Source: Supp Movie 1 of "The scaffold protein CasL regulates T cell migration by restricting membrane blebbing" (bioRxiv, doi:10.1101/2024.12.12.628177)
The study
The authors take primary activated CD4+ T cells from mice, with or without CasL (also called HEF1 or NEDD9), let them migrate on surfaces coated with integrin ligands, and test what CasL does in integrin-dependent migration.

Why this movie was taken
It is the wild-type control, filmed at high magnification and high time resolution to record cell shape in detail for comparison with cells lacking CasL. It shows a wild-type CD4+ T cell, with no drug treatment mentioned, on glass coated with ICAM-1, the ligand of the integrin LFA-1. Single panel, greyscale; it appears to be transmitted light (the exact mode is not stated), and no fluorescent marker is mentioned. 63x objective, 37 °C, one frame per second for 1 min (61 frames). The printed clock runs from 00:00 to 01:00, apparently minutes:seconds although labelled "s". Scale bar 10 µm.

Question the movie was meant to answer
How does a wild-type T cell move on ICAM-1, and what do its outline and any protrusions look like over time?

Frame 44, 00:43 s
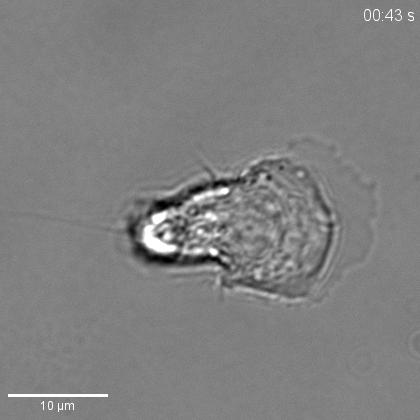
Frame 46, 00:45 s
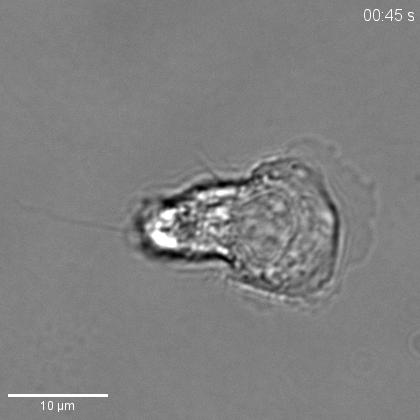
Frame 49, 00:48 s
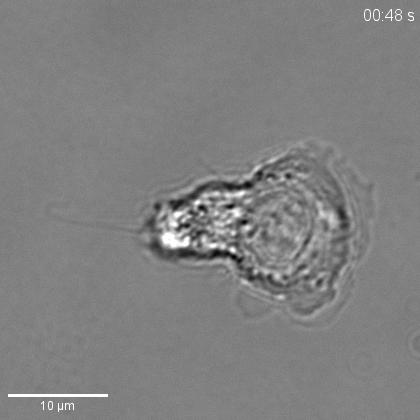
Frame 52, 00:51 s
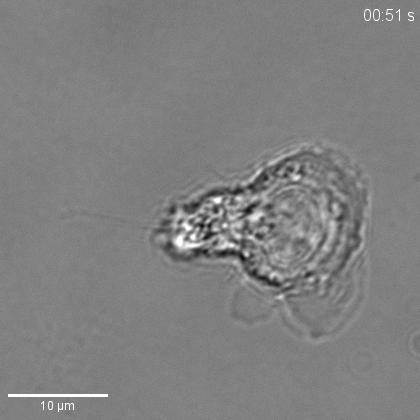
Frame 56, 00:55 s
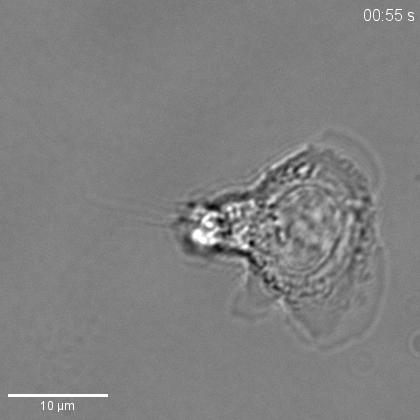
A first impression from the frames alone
The released trailing thread does not snap back but stays long and mostly straight for about 10 s. Seen: after the outer end swings and comes into view near 00:45-00:46, about 10-11 µm of thread remains. Its end hooks at 00:48, and it is still roughly 8-9 µm long and fairly straight at 00:51-00:55. Established: a bare membrane tether under tension normally recoils quickly once released. Inference: the slow, partial shortening suggests a stiff core (actin or microtubule), low membrane tension at the uropod, or an end that still drags on the substrate. Any of these would change the simple retraction-fibre reading.

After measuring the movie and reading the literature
Freed T-cell tail thread stays long, bends sharply
In one filmed T cell, a thin thread behind the cell lost its far attachment, folded at its end into a tight hairpin, and was then towed along still about 9 µm long for the rest of the roughly ten seconds in which it could be followed.

One thread in one wild-type cell was examined. What cannot be tested comes first: the attachment lies outside the picture, so release and any instant recoil are unseen; this cell carries no actin, membrane or tubulin label; contact of the thread with glass is unknown.

What is seen. A thin thread runs back from the uropod. It is 6-12 SD darker than the same path in empty areas in frames 44-55. Its outer end enters view at frame 46. The distance from end to uropod falls from 11.3 to 9.2 µm in 3 s, about 0.7 µm/s, and then only to 8.5 µm in 7 s, 0.14 µm/s (95% 0.03-0.25 for digitising error). In this second phase the end travels nearly as fast as the uropod, so the thread is towed. Persistence is therefore confirmed.

Two parts of the first reading change. First, 'does not snap back' is not established. Before release, the thread lines pivot about a point 1.3-3 µm outside the frame, suggesting that the end jumped 3-4.6 µm within one frame interval. But the pivot fails in the last five frames, so the attachment may have been slipping, and the jump stays a possibility. Second, the thread is not always straight. At frame 49 its end is a hairpin of about 0.56 µm radius, darker than all 300 control positions; the free arm is visible in that frame alone. A frame later the end is a dark knot and 2.4 µm of contour is no longer visible, so conservation of length is not shown.

What it may mean. A thin flexible actin core inside the membrane tube is the best fit, about 60%. The paper's own fixed cells support it indirectly: phalloidin labels thin rear fibres in the wild-type cell of Fig 5A, one with a small ring at its tip, and a rear thread in 1 of 4 knockout cells in Supp Fig 3. Against it, the lifeact movie shows no thread even brightened. The main rival is an end dragging on ICAM-1; the apparent pause between frames 49 and 50, which would favour this, is within error. Exchange for a neighbouring thread is not fully excluded.

Repeats: none clear in four other movies. Movie 5 shows a thread disappearing from outside in over about 8 s, but its outermost band behaves inconsistently and its root is hidden.

The paper does not discuss the threads in what was read; Fig 3A stops at 15 s. Actin-filled tethers that buckle on retraction and leukocyte tethers that outlast release are published; the neutrophil retraction paper could not be read. This is an ordinary but well-seen case of a known kind.

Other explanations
1. End still dragging on or re-catching ICAM-1 glass (about 22%). For: in-focus knot at the end f50-54, thread straight afterwards. Against: the stall at f49-50 is within error and the end otherwise advances with the cell. Needs interference reflection; cannot be run. It can coexist with an actin core.
2. Original thread gone, another thread seen (about 10%). For: second thread from f51, root shift. Against: outer end followed in every frame f46-55.
3. Bare membrane tether at low tension (about 6%). For: slow phase. Against: straight before release (residual about 0.3-0.6 px); phalloidin-positive rear threads in the paper.
4. Microtubule or thick stiff core (about 2%). Against: bend radius about 0.56 µm. No tubulin label.
5. Artefact: rejected; see contrast controls, and the hook's position is empty in neighbouring frames.

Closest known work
Nearest opened: PMC13578904 (passages). Axon membrane tethers fill with actin, whose detachment and retraction comes with helical buckling. Same: thin tube, slow retraction, bending. Differs: neurons, bead-held end, labelled actin inside an attached tube.
PMC8960877 (passages): filopodia and extracted tethers fill with F-actin, sweep, bend and coil. Differs: other cells, not a released trailing thread.
PMC4928115 (passages): neutrophil tethers 2-30 µm outlast breakage as slings in about 15% of breaks. Differs: strong flow, selectin, under 100 ms.
PMC3514515 (neutrophil spontaneous tether retraction): closest by title, NOT readable, so prior numbers are unchecked.
Left as new: only the case itself, a uropod thread of a crawling T cell on ICAM-1, with a measured slow towed phase. Eight further searches gave titles and openings only.

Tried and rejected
Automatic ridge tracing: broke on faint thread and ran into the cell; lengths are hand-digitised. Automatic tip detection in movie 5: threshold inside noise; replaced by bands, whose shifted control crossed the cell and is invalid, so f48-51 (-0.1 to -2.7) serve as background. Fast first jump as a measured fact: withdrawn to an extrapolation, since the pivot fails in f41-45. Stall at f49-50 as evidence of re-adhesion: not significant. Movie 5 as a repeat: downgraded to ambiguous. 'Straight stiff rod': rejected by the hairpin.

